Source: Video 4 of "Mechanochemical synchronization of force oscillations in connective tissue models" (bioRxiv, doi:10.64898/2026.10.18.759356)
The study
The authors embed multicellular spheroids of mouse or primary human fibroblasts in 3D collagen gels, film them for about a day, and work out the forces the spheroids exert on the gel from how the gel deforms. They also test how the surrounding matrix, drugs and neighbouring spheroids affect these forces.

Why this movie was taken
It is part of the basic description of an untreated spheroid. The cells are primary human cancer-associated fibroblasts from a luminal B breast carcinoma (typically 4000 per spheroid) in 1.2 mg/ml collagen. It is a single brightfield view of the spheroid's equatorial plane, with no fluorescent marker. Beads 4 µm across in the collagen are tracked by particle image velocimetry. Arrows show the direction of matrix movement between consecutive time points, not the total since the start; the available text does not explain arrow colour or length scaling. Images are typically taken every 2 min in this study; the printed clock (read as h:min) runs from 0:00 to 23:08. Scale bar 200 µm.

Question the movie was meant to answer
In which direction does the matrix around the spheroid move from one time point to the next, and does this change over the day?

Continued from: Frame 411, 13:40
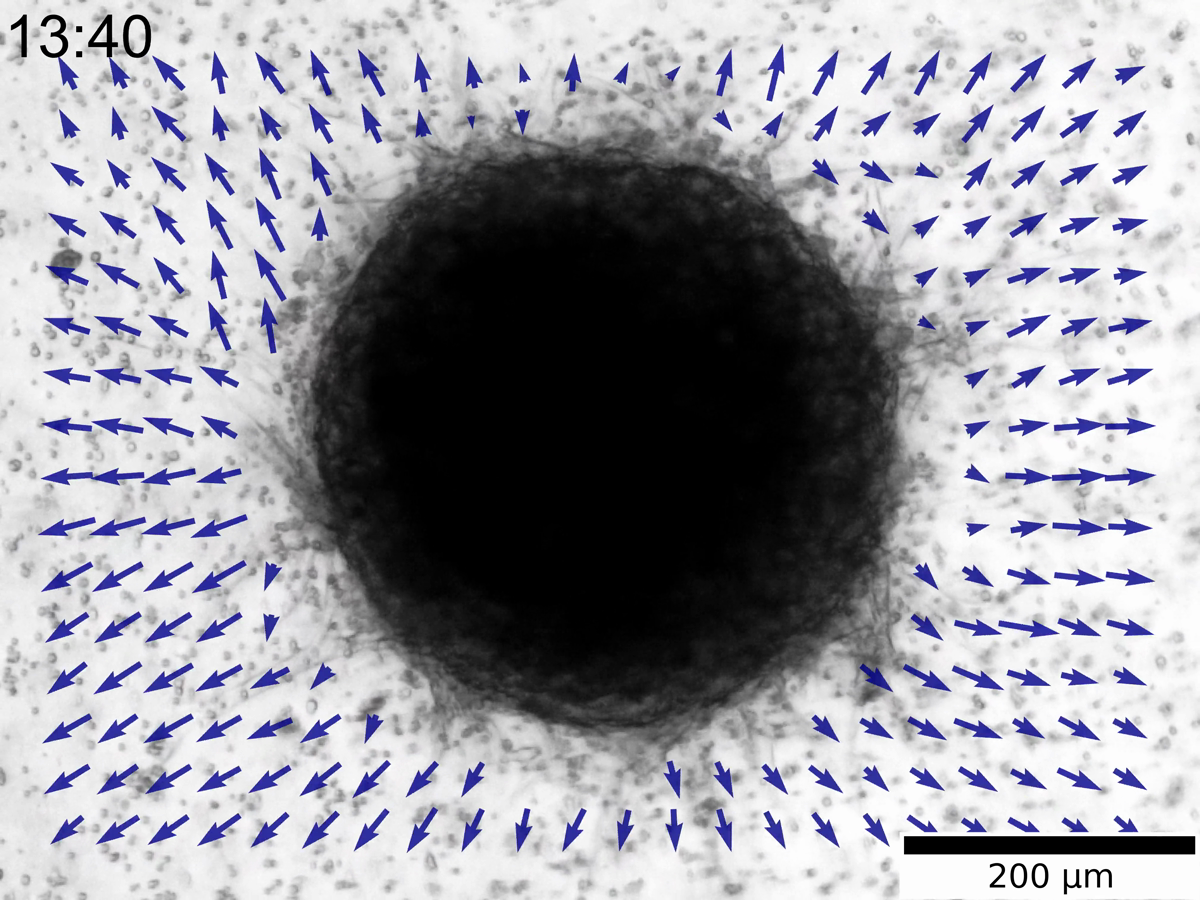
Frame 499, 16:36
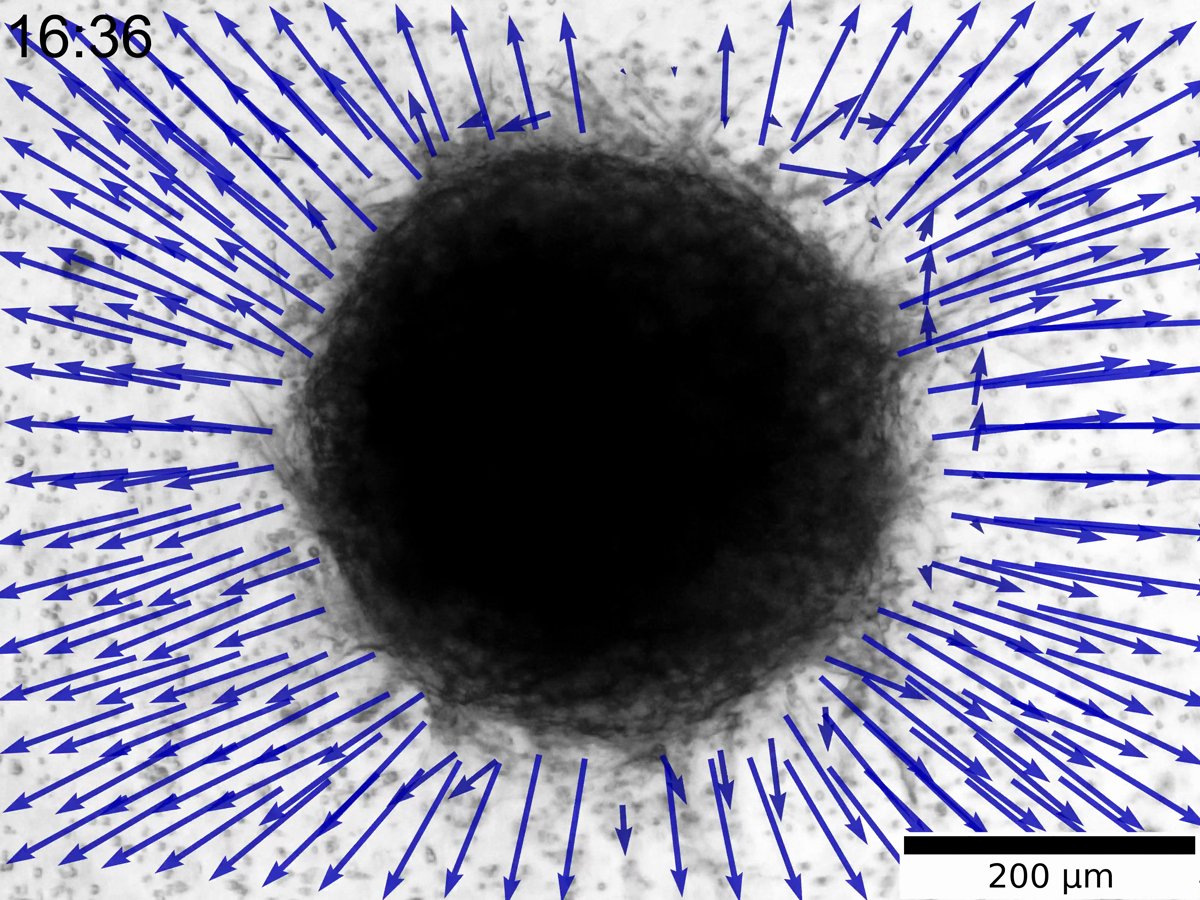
The fibroblasts pulse harder, and the large outward step at 16:36 is another release in the series. The gel also moved outward around 14:04, 14:48, 15:04, 15:16, 15:32, 15:56 and 16:16, by about 3.5 to 4 µm in most cases, roughly half as much again as in the previous hours. The step at 16:36 is of the same size as its neighbours and no stronger than that at 15:16. Between releases the collagen is drawn back within several minutes and then becomes nearly still, as at 14:32 and 15:52.

Larger steps could mean that more cells relax together, or that a gel under higher tension springs back farther. The release is partial: most of each step is recovered before the next, and the protrusions neither collapse nor retract with it. Outward motion is large out to the map's edge on nearly every side. The few sideways arrows sit near dense protrusions, where beads are probably mistracked.

The slow pull continues beneath: the mapped collagen ends about 5 µm closer than at 13:40 even though this interval closes on an outward step, and the aggregate's width barely changes.

Surface fibroblasts keep extending into the collagen: on one flank a strand lengthened by 14:08 and persists beyond the repeated releases, suggesting stable anchorage. No cell has clearly detached.

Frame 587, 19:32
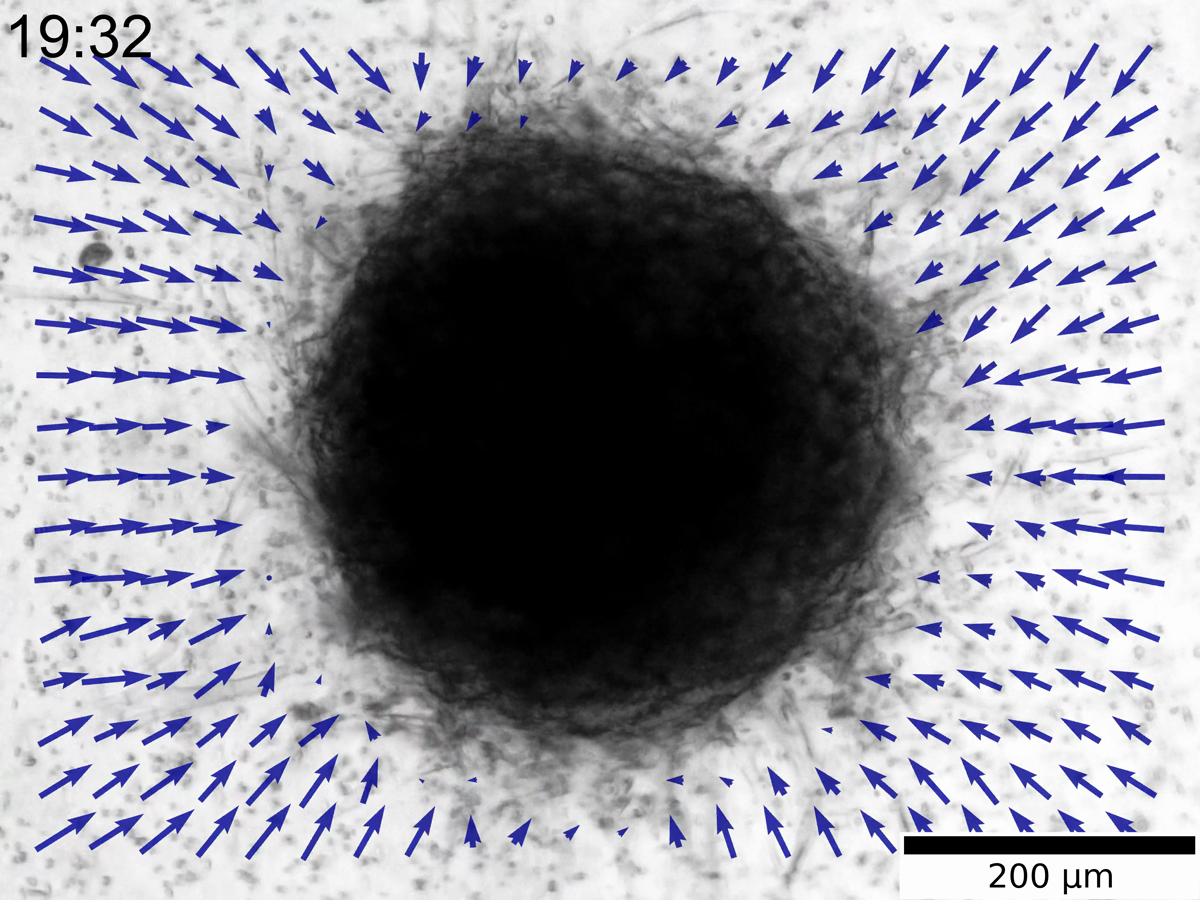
The fibroblasts reach their strongest pulsing so far, about one release every 16 to 28 min, while still contracting the collagen overall. Outward steps come at about 16:52, 17:12, 17:36, 17:52, 18:20, 18:40, 19:04 and 19:28, mostly 3.5 to 5 µm, the largest at 17:36. They are not much more frequent than in earlier hours, but bigger. The convergence on every flank at 19:32 is the re-tightening that follows the release at 19:28.

Nearly all of the mapped collagen moves outward in each step, and opposite flanks peak together within the few minutes that can be resolved here. This points to relaxation coordinated across several thousand cells. Motion is somewhat smaller right beside the rim, probably because compacted matrix and protrusions there hinder both movement and tracking; beyond it the displacement hardly changes with distance, which does not fit a simple swelling or change of image scale. The protrusions neither collapse nor retract together, so the cells keep their grip.

Net, the mapped collagen ends roughly 8 µm closer than at 16:36. The aggregate's width is about unchanged while its surface cells keep dense fans of branched protrusions. Faint streaks farther out could be protrusion tips, collagen bundles or elongated cells; none can clearly be called detached.

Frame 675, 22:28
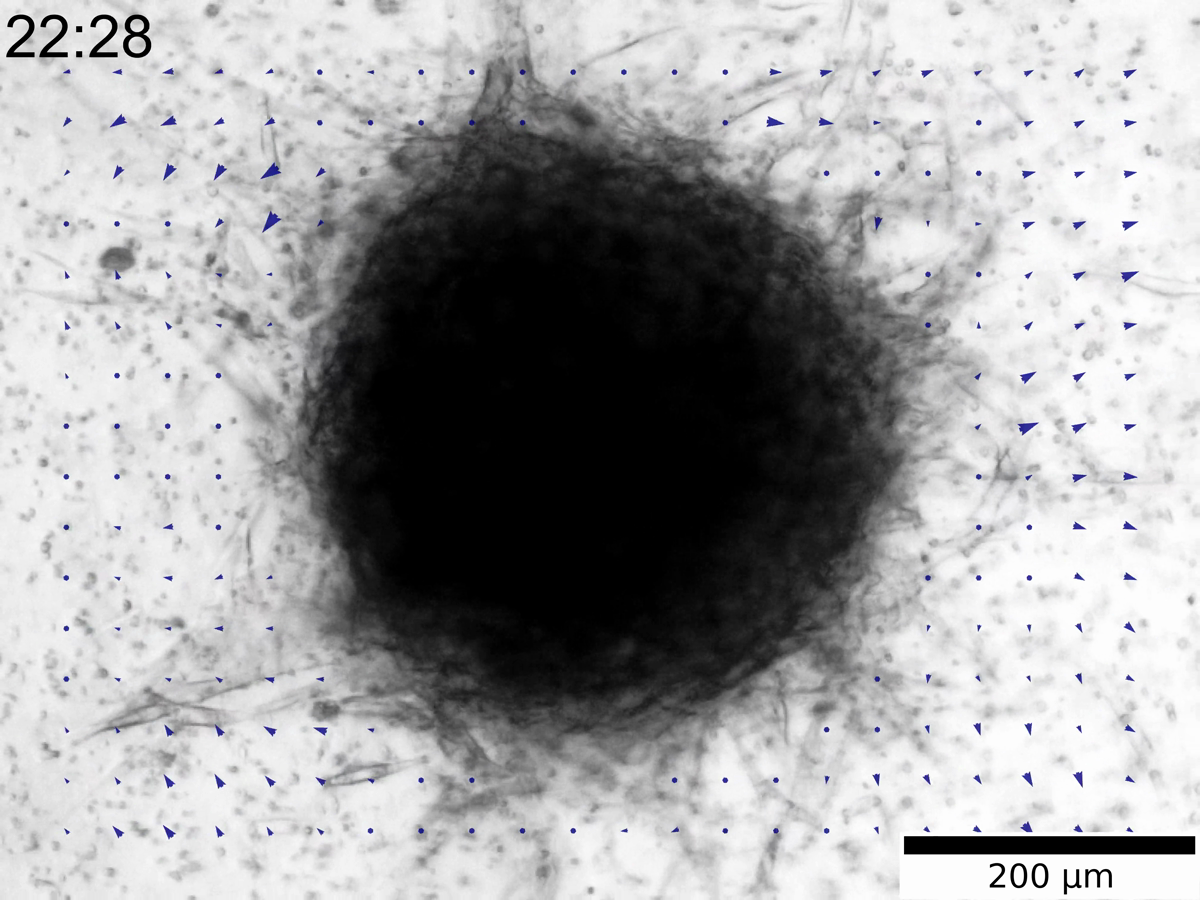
The fibroblasts are now clearly invading the collagen while the aggregate goes on pulsing, a little more slowly. Outward steps come at about 20:04–20:08, 20:48, 21:12, 21:40 and 22:00, each of 3 to 4 µm, now roughly 28 min apart on average. After each, the matrix is drawn inward (21:00, 21:28) and then nearly stops; the stillness at 20:32 and 22:28, with small uneven arrows, is this late phase of the cycle. Near-zero arrows mean little new movement, not absent force; the cells probably hold the gel under tension until the next release. The net pull continues at about 3 µm per hour, leaving the mapped collagen some 8 µm closer than at 19:32.

From about 20:24 a spindle-shaped cell lies in the gel beside the lower rim with no visible link to it, the best candidate yet for a detached cell, though it could connect outside this plane. Nearby, branched strands become sharper and longer by 22:28, and a thick column, already visible by about 20:20, grows from the opposite rim. These are probably fibroblasts migrating along collagen aligned by earlier pulling. They lengthen across several pulses, so the repeated releases do not stop invasion. The aggregate's width is about unchanged, so outgrowth has not visibly depleted it.

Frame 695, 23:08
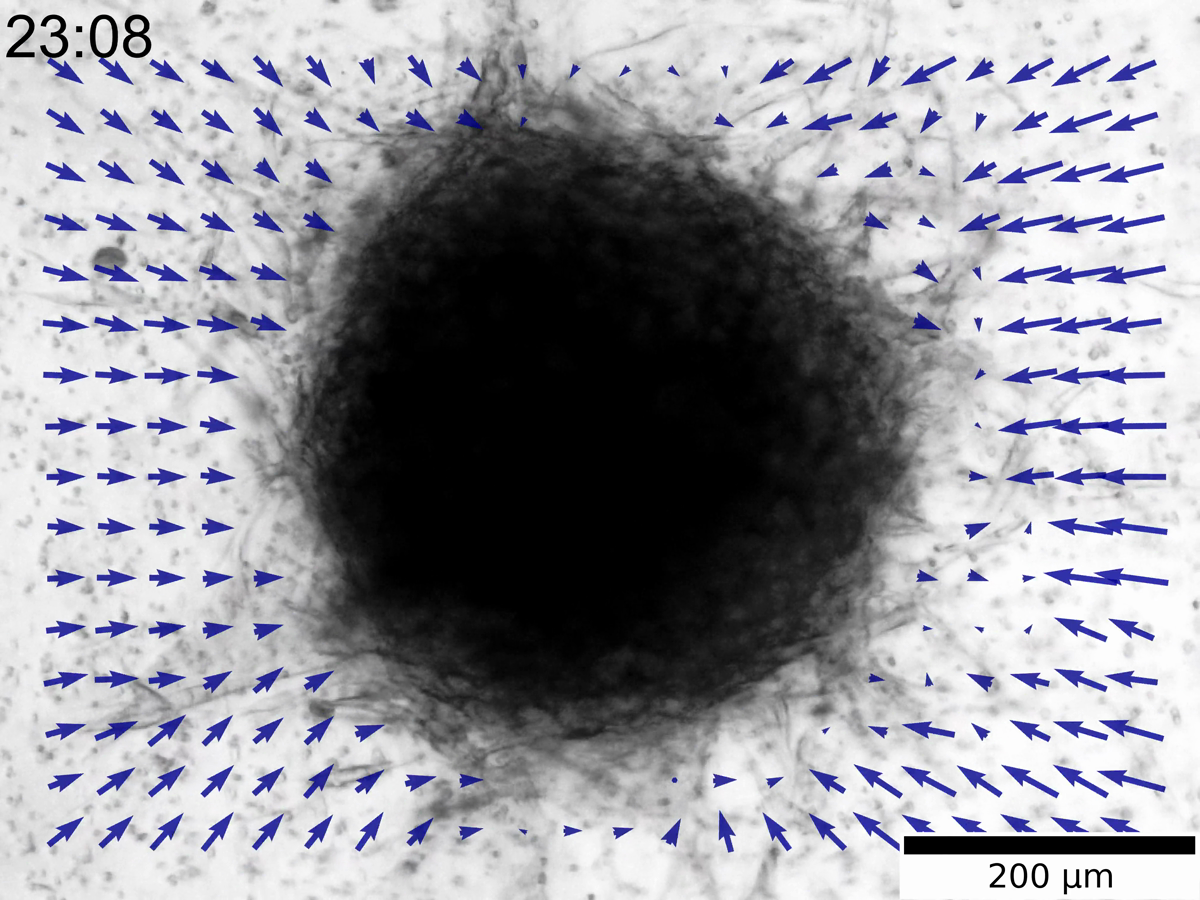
The aggregate completes two more pulses in these last 40 minutes, and this explains the missing net gain. Collagen steps outward on every side at 22:32 by about 4 µm, drifts inward from 22:40, slowing to near-stillness by 23:00, jumps outward again at 23:04 by about 3.5 µm, and converges at 23:08. The two releases are about 32 min apart, and the second is no stronger than many before it. Because the interval opens just before one release and closes just after another, the mapped collagen ends 2 to 3 µm farther from the aggregate, small against the roughly 120 µm drawn in over the day.

The 23:04 jump is probably a brief, partial relaxation of many cells. An invading strand near the lower rim loses contrast in the same step and partly regains it at 23:08, faster than migration could achieve, so the gel probably also shifts slightly through the focal plane as it recoils. The candidate detached cell stays visible. The inward motion at 23:08 is weakest, even slightly reversed, at one rim and strong farther out, as the cells begin to re-tighten the gel.

Over the day, the fibroblasts drew collagen inward, first steadily and then in recurrent cycles of quick release and slower re-contraction, while their surface cells grew into it and the aggregate became slightly wider.

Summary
Surface fibroblasts of the spheroid draw in collagen, probably by gripping fibres through adhesions and pulling with actomyosin, neither of which is labelled here. The fibre network carries this pull to the edge of the mapped area. For the first two hours the matrix converges almost continuously, by about 40 µm, interrupted only by stalls of minutes (0:32, 0:40, 0:48). At 2:28–2:32 the whole gel steps outward for the first time. From then on the aggregate pulses: about 50 brief outward steps occur by 23:04, irregularly at first and then roughly every 20 to 30 min. Each lasts minutes and is followed by inward motion that starts fast and fades, so the cells probably relax together in part and then contract again. The steps grow from about 1–2 µm before 5:00 to 4–5 µm around 17:00–19:30. Recovery exceeds release, so the mapped collagen ends roughly 120 µm closer.

The aggregate did not shrink; it became about 10% wider, mostly in the first 6 to 8 hours, so the cells probably reeled in matrix at the surface. Protrusions were clear by 3:20, branched and thick by 10:44, and dense by 19:32. By 22:28 invading strands had lengthened, and one spindle-shaped cell lay possibly detached in the gel from about 20:24.

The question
The movie answers this well for direction. The matrix moves mostly inward, toward the spheroid, from all sides. The direction does change: from 2:28 to the end, inward motion is interrupted by short outward steps on every side (for example 2:32, 7:08, 12:52, 17:36, 23:04). The strongest inward arrows (2:36, 10:44, 19:32) come just after such a step, and near-still moments (8:16, 22:28) just before one. The steps are most likely cellular. They barely change with distance inside the map, unlike a change in image scale, and bring little focus change on average. In a wider companion view of another such spheroid they weaken outward, and companion spheroids in collagen of three concentrations pulse, whereas those in GelMA or Matrigel do not. Similar synchronised twitches are published for luminal B spheroids (PMC7192581). What remains unclear is what triggers and synchronises them. Arrow length broadly follows bead movement, but its scale is not given, and direction alone does not give accumulated force.

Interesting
1. Thousands of cells release and re-tighten the gel together. A signal passing between cells, such as calcium, or feedback through the strain-stiffened collagen could synchronise them. Confidence in a cellular cause is high, in either mechanism low. Image a calcium or myosin reporter every few seconds, and block myosin, integrins or cell–cell coupling in turn.

2. Collagen moves inward for hours while the aggregate widens slightly. The cells may compact matrix at the surface while the aggregate core resists compression, or loosening and outgrowth may offset shrinkage. Confidence is high for the observation, moderate for surface reeling. Image labelled collagen and nuclei in 3D.

3. Visible protrusion and invasion follow an early inward pull and continue through the pulses, while beside dense protrusions the motion becomes weak or disordered (10:44, 23:08). Pulling may align tracks for invasion, while protrusions push or remodel locally. Confidence is moderate for the order, low for causation, since mistracking is likely there. Use fibre imaging with timed myosin inhibition or pre-aligned gels.

